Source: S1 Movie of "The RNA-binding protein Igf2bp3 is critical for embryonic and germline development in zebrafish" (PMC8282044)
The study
The authors examine zebrafish with mutations in igf2bp3 and ask what the protein does in early embryos and in the germline. Primordial germ cells (PGCs) are the precursors of the germline; in zebrafish they migrate to the future gonad region.

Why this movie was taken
It is part of the live imaging of PGC behaviour. It shows one living embryo at late gastrula (80% epiboly), maternal-zygotic mutant for igf2bp3 la659Tg (a retroviral insertion in intron 1), so it lacks both the mother's and its own normal gene copies. PGCs are labelled with GFP from a GFP-nos1 3'UTR reporter, shown here in grey. Single panel: dorsal to the right, animal pole towards the top, gastrula margin towards the bottom. The clock runs from 02:00 to 230:00, apparently min:s, with frames probably about 2 min apart. Thin coloured marks on some cells are not explained; they are probably tracking overlays. Scale bar length not stated. No wild-type embryo is shown.

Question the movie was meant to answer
How do the labelled PGCs move, and how are they distributed, in this mutant embryo from late gastrula onwards?

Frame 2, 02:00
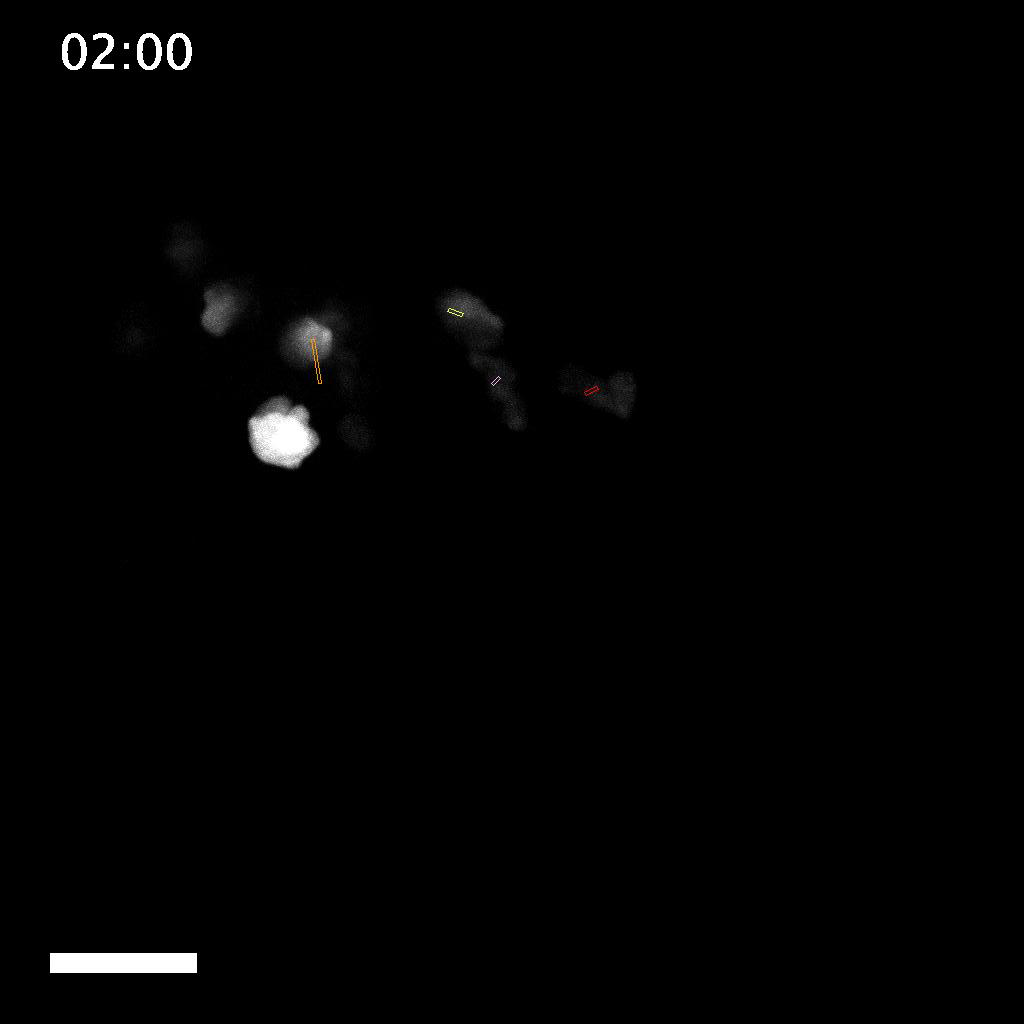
Primordial germ cells (PGCs) are being followed on their way to the future gonad. In zebrafish, inherited maternal germ plasm specifies them. They then crawl individually, pushing out pressure-driven blebs and using the receptor Cxcr4b to follow Cxcl12a made by somatic cells, while gastrulation movements also carry them. The nos1 3'UTR confines the reporter: its mRNA is silenced and degraded in somatic cells, partly by miR-430, but protected in PGCs by germ-plasm proteins such as Dnd1. Igf2bp3 binds RNAs and can stabilise them, so the movie probes whether PGCs without maternal or zygotic Igf2bp3 can still move and gather properly.

At late gastrula, this mutant has made PGCs that retain the reporter: roughly eight to ten labelled bodies are visible against a dark soma. They are scattered as a loose band, with more toward the ventral side and a few reaching dorsally, so they have not gathered into one group. Several of the dorsal cells are elongated, as polarised migrating cells would be, whereas the brightest body is rounded and lobed, either a blebbing cell or several in contact. GFP varies widely, perhaps through unequal reporter inheritance, RNA stability or depth. One frame shows no movement, and without a wild-type embryo none of this can be called abnormal.

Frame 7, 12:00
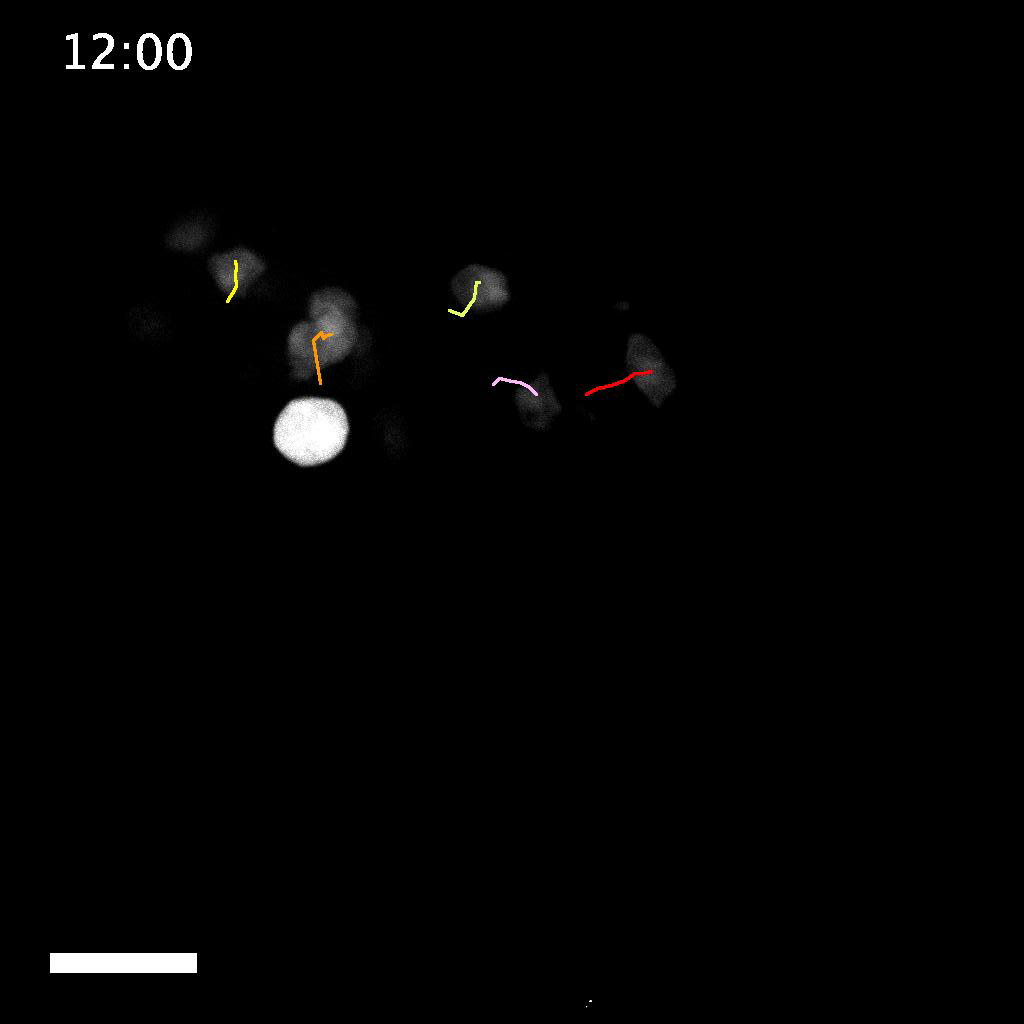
The PGCs without Igf2bp3 are motile, and individual cells behave differently. Nearly all shift dorsally, even the faint ones, which suits convergence of the surrounding tissue, although embryo drift could contribute. Differences on top of this shift suggest active crawling: the dorsalmost cell advances about one cell width in 10 min, its dorsal neighbours diverge toward the animal pole and the margin, and a more ventral cell heads mainly animalward. The dorsalmost cell also extends a thin animalward process tipped by a small bulb at 06:00. By 08:00 the bulb lies apart from the cell, which has therefore probably shed a small cytoplasmic fragment, although a thread too thin to resolve could still join them. A second, smaller speck appears near the marginward cell.

The brightest PGC elongates and throws out rounded, bleb-like protrusions until about 06:00, then withdraws them and becomes a smooth sphere by 12:00. It now looks like one blebbing cell rather than a cluster. Known PGC tumbling phases usually keep blebbing in all directions, so smooth rounding may instead mean entry into mitosis; division would test this. Beside it, a cell has become a multilobed body, through contacting PGCs or large blebs.

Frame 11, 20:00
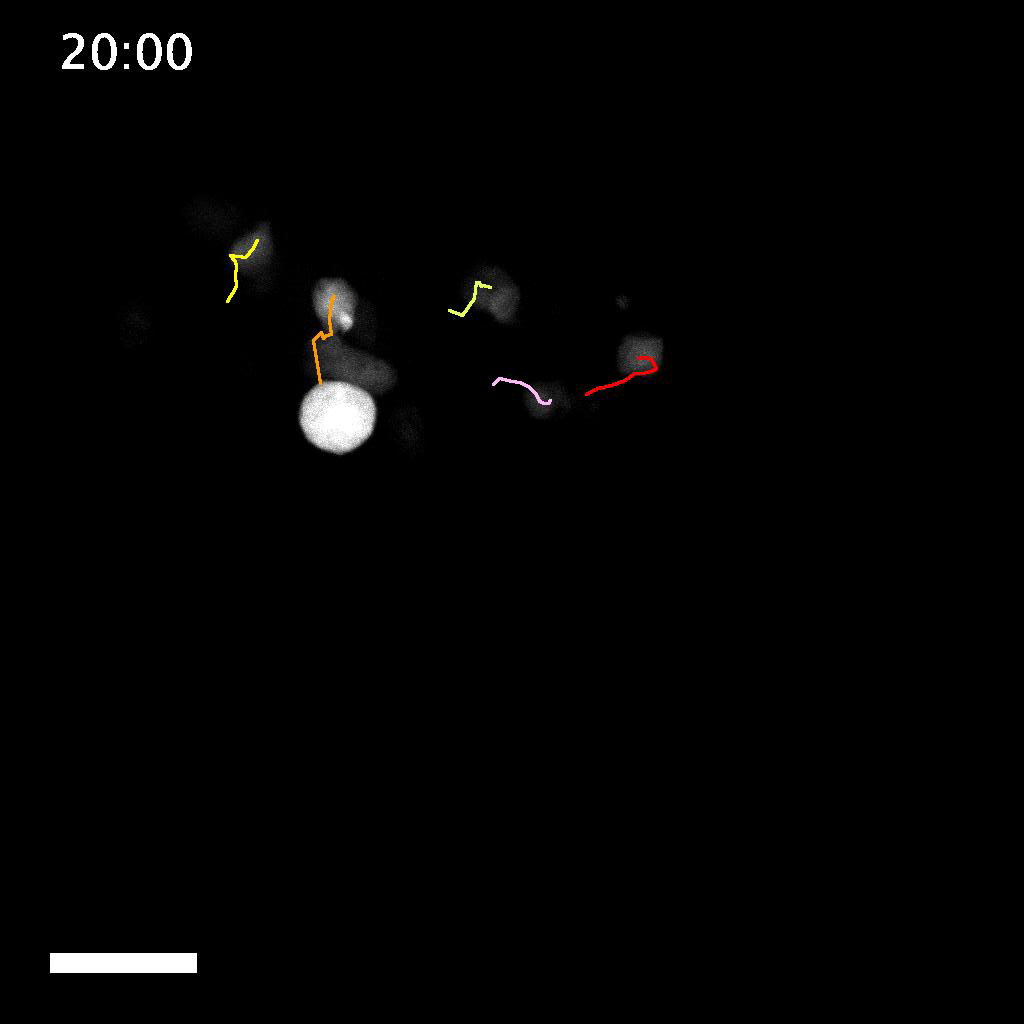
The mutant PGCs are alternating between moving and pausing rather than travelling steadily. The dorsalmost cell rounds up and turns back slightly, while its animalward neighbour extends a broad dorsal lobe by 14:00–16:00, swings it toward the margin at 18:00, then shortens with little net gain. This resembles known PGC run-and-tumble behaviour, in which cells lose and rebuild polarity, though without a wild type its frequency cannot be judged.

The multilobed body resolves into a compact, brighter cell moving animalward and a dimmer one that elongates dorsally alongside the brightest PGC. Their different GFP levels favour two PGCs separating after contact, although division cannot be excluded. The brightest PGC stays spherical with only small bulges and does not divide, leaving mitosis unproven. It and several other ventral cells still shift dorsally while the small remnant near the dorsalmost cell hardly moves, so uniform embryo drift is a poor explanation; convergence plus crawling fits better.

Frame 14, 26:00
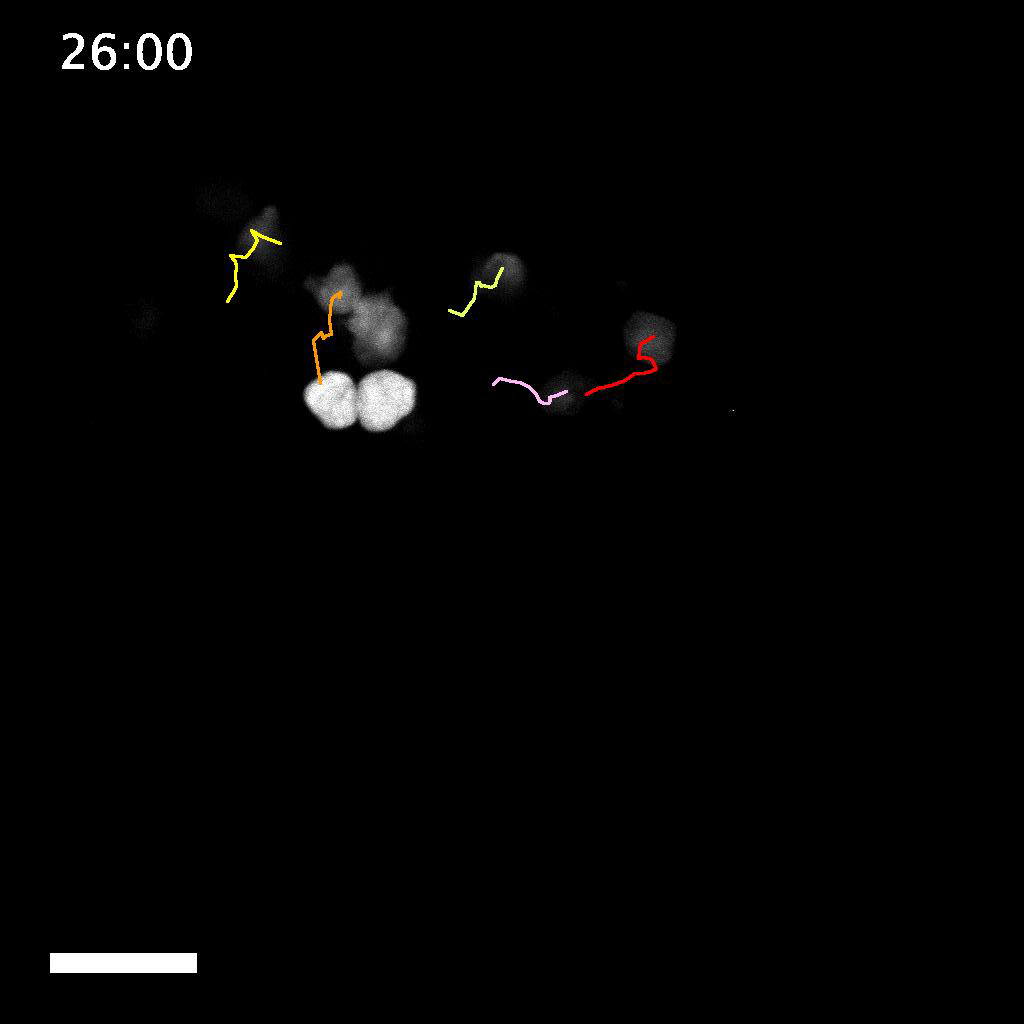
The brightest mutant PGC divides, which settles the earlier question: its smooth rounding was entry into mitosis, not a migratory pause. It remains spherical until 22:00, narrows into an oblique two-lobed body at 24:00, and by 26:00 is two rounded cells of similar size and GFP level, lying side by side along the dorsoventral direction. That timing fits about 10 min of rounding, then rapid cytokinesis, and the pair's axis turns as the furrow closes. Equal GFP suits symmetric sharing of cytoplasm. So this PGC can divide without Igf2bp3, although one event says nothing about the rate.

The dim neighbour stops pointing dorsally, turns animalward and shortens against the compact PGC, whose surface puts out small bulges. It also looks brighter, perhaps by moving into focus. Most PGCs shift slightly animalward, but so does the remnant, so tissue movement or drift probably explains much of this step, with the marginward dorsal PGC still edging dorsally.

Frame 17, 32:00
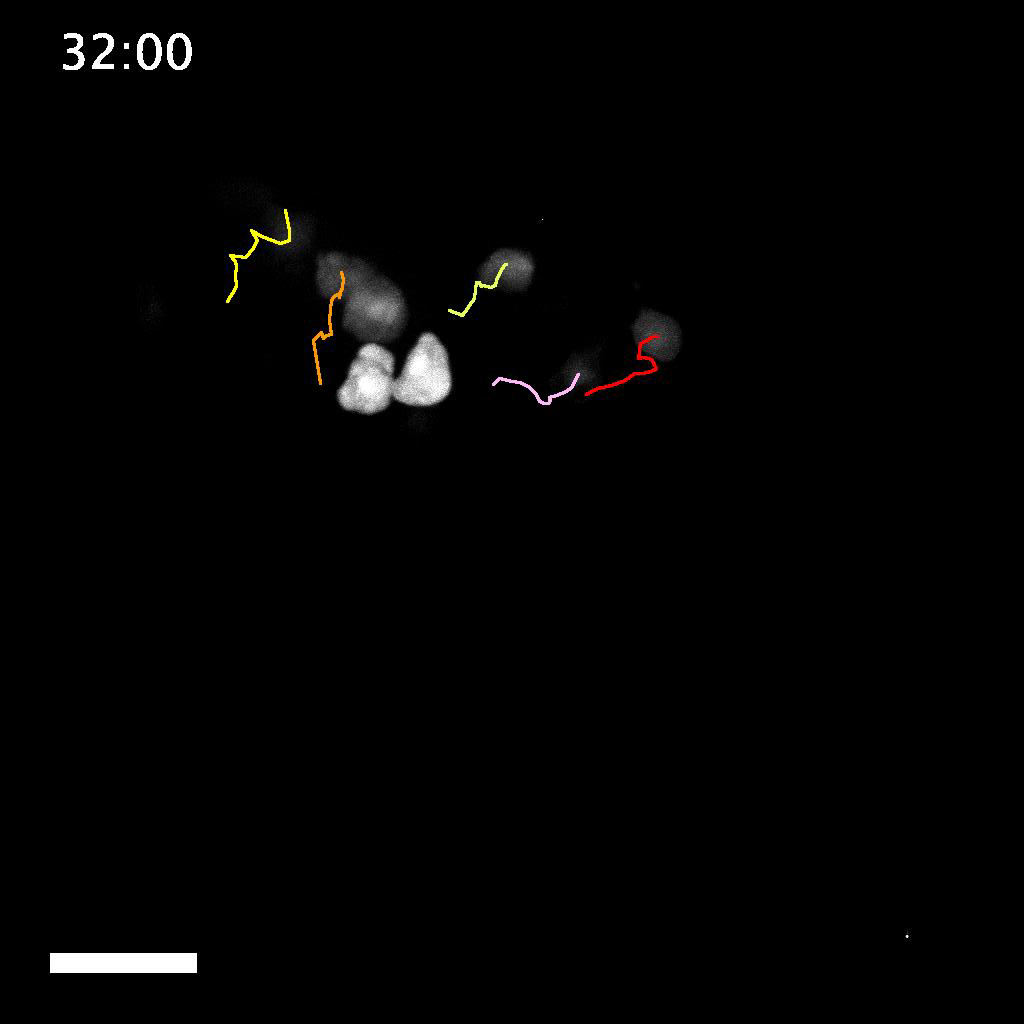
The two daughters of the divided PGC regain motile behaviour within minutes, consistent with the cortex being released from mitotic rounding. The dorsal daughter bulges animalward by 28:00. The ventral one stretches ventrally, away from its sister, by 30:00, then abandons that lobe, and by 32:00 both point animalward, one tapered and the other with a blunt, bleb-like lobe. In other work a PGC leaving division first builds its front opposite the cleavage plane, and a Cxcl12a gradient turns both sisters toward its source (PMC8260996). The shared animalward turn would fit a common cue, but nothing here reports one. They still touch at a narrow contact, and whether a cytoplasmic bridge remains cannot be seen. The pair shifts dorsally by over half a cell width while the adjacent compact and dim PGCs do not, so drift alone cannot explain it; crawling probably contributes. Mutant PGCs can therefore re-enter motility after division.

The compact PGC extends a long process animalward and ventrally until 30:00, then withdraws it without leaving its dim neighbour. The dorsalmost PGC stays rounded and nearly stationary, while the marginward one edges animalward and dorsally. The ventral PGC fades within two minutes, too fast for GFP turnover, so it has probably moved deeper.

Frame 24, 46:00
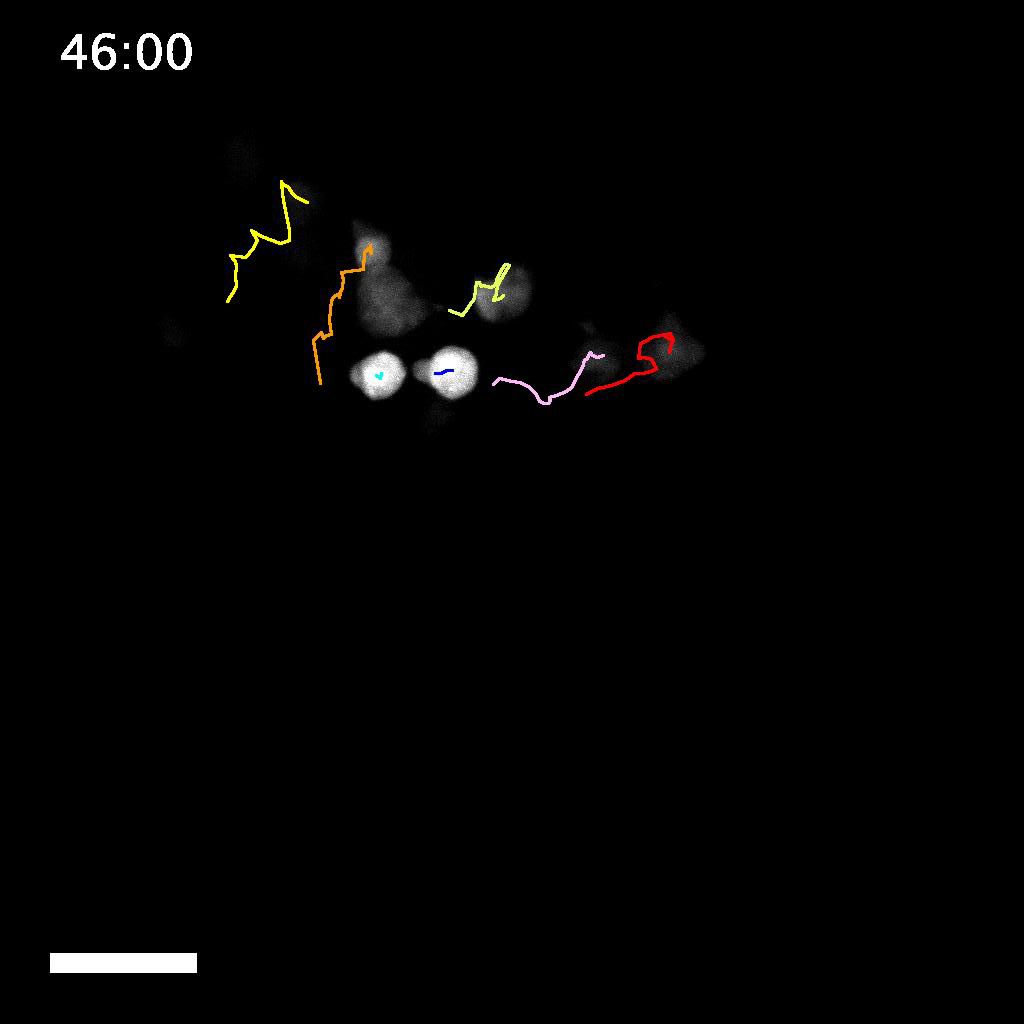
The two daughter PGCs complete their visible separation. Their narrow contact persists at 36:00 and a dark gap divides them by 40:00, which fits abscission, though a bridge too thin to resolve could remain. The motility I described after division was only a brief burst: the dorsal daughter becomes a smooth sphere by 36:00 and the ventral one turns compact with a small bulge, so both lose their polarised shape. A second mitosis this soon is unlikely; a pause while polarity is rebuilt is more probable. By 46:00 both bleb ventrally, the dorsal one toward its sister, although its body has shifted further dorsally, so this bleb has not yet produced forward movement.

The compact PGC keeps its place on the animalward side of its dim neighbour and puts out a small animalward bleb by 44:00 that tapers by 46:00. The dim neighbour dims further and broadens, then extends a pointed process dorsally, so the two touching cells point in different directions. The animalward dorsal PGC reverses toward the margin, and the dorsalmost becomes angular with little net gain. These differing paths favour individual crawling over shared tissue flow, and the PGCs remain scattered.

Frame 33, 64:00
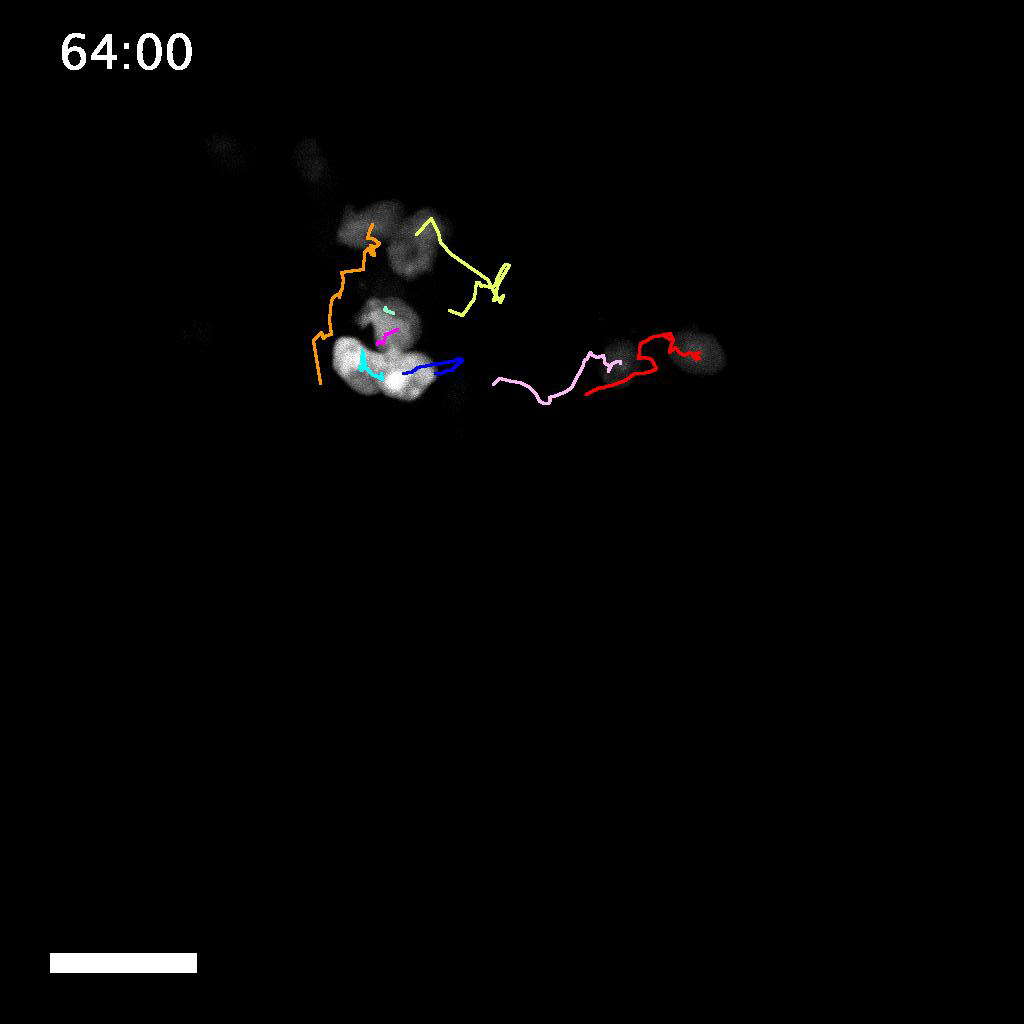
The mutant PGCs on the ventral side are drawing together, mainly because two cells repolarise and crawl ventrally, against the earlier dorsal shift. The dorsal daughter still lacks a fixed front at first: it swings its blebs from ventral to animalward by 48:00–52:00. By 56:00 it is elongated ventrally, then sends out a tapered process and meets its sister by 60:00–64:00. The animalward dorsal PGC follows the same sequence faster, extending a long ventral process by 56:00 and moving nearly two cell widths to lie beside the compact PGC. The dorsalmost pair only edges dorsally, so tissue flow alone cannot explain these opposite paths. A shared Cxcl12a-rich region could draw the ventral group, with contact adhesion perhaps holding it, but neither is reported here.

The dim neighbour narrows into a stalk that reaches the ventral daughter by 50:00, rounds up briefly at 54:00, and becomes two-lobed by 56:00. Two tracks now start within it, suggesting two cells. One round frame is too little to show mitosis, so division, overlapping PGCs and a lobed single cell all remain possible.

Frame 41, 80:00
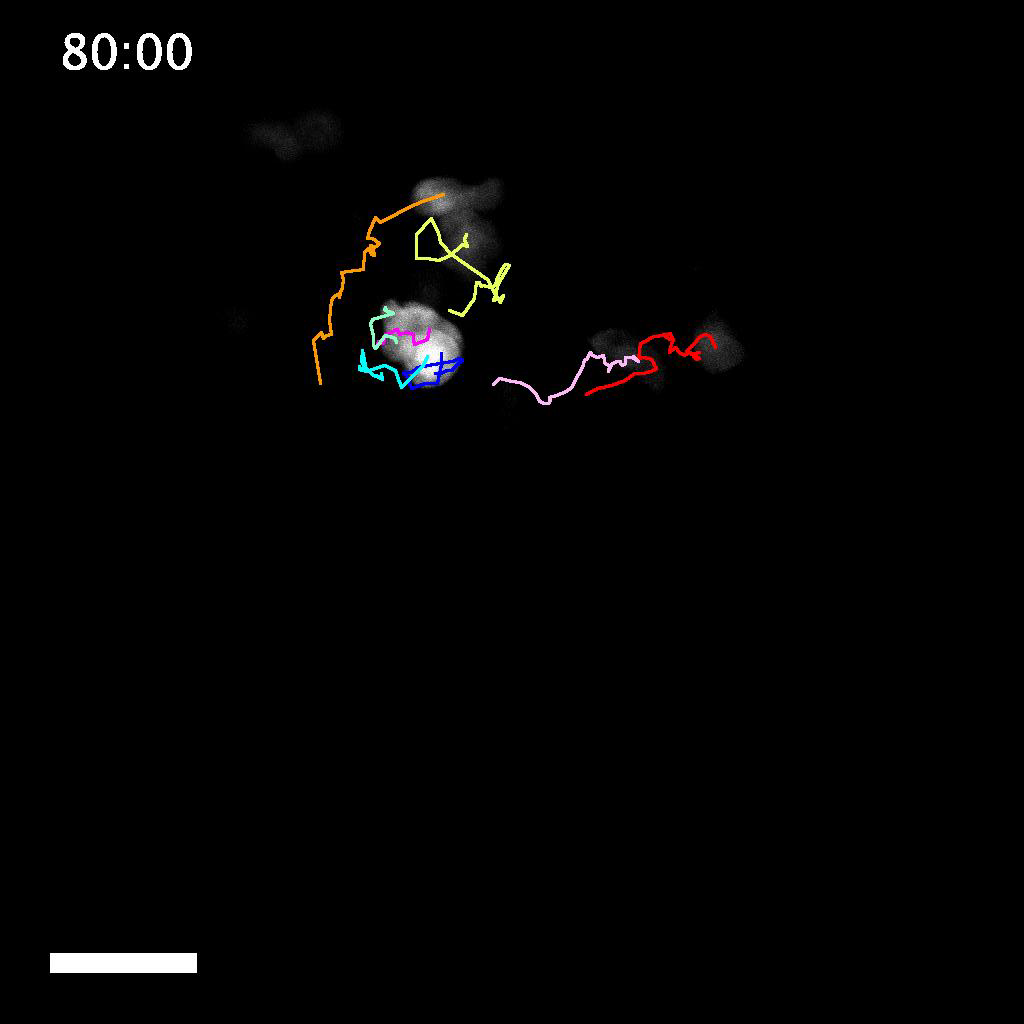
The mutant PGCs on the ventral side tighten into a compact mass. The daughters and the two-lobed dim body surround a small dark gap at 66:00, close it by 70:00, and pack into one rounded mass by 80:00. Their tracks loop and exchange places within this mass, so the cells stay motile while in contact. Local Cxcl12a retention, cell adhesion, or both could hold them together; overlap in depth may exaggerate the packing.

The animalward pair behaves differently. The former animalward dorsal PGC reverses and extends dorsally by 72:00–74:00, then dims, probably moving deeper. The compact PGC elongates from 74:00 and advances dorsally by more than a cell width by 80:00, passing over its partner's animalward side, so their ventral meeting was no settled endpoint.

The packed mass and faint ventral PGCs also shift dorsally while the dorsal pair gains less, consistent with tissue convergence beneath individual crawling. Gathering therefore remains local, with the dorsal pair still apart.

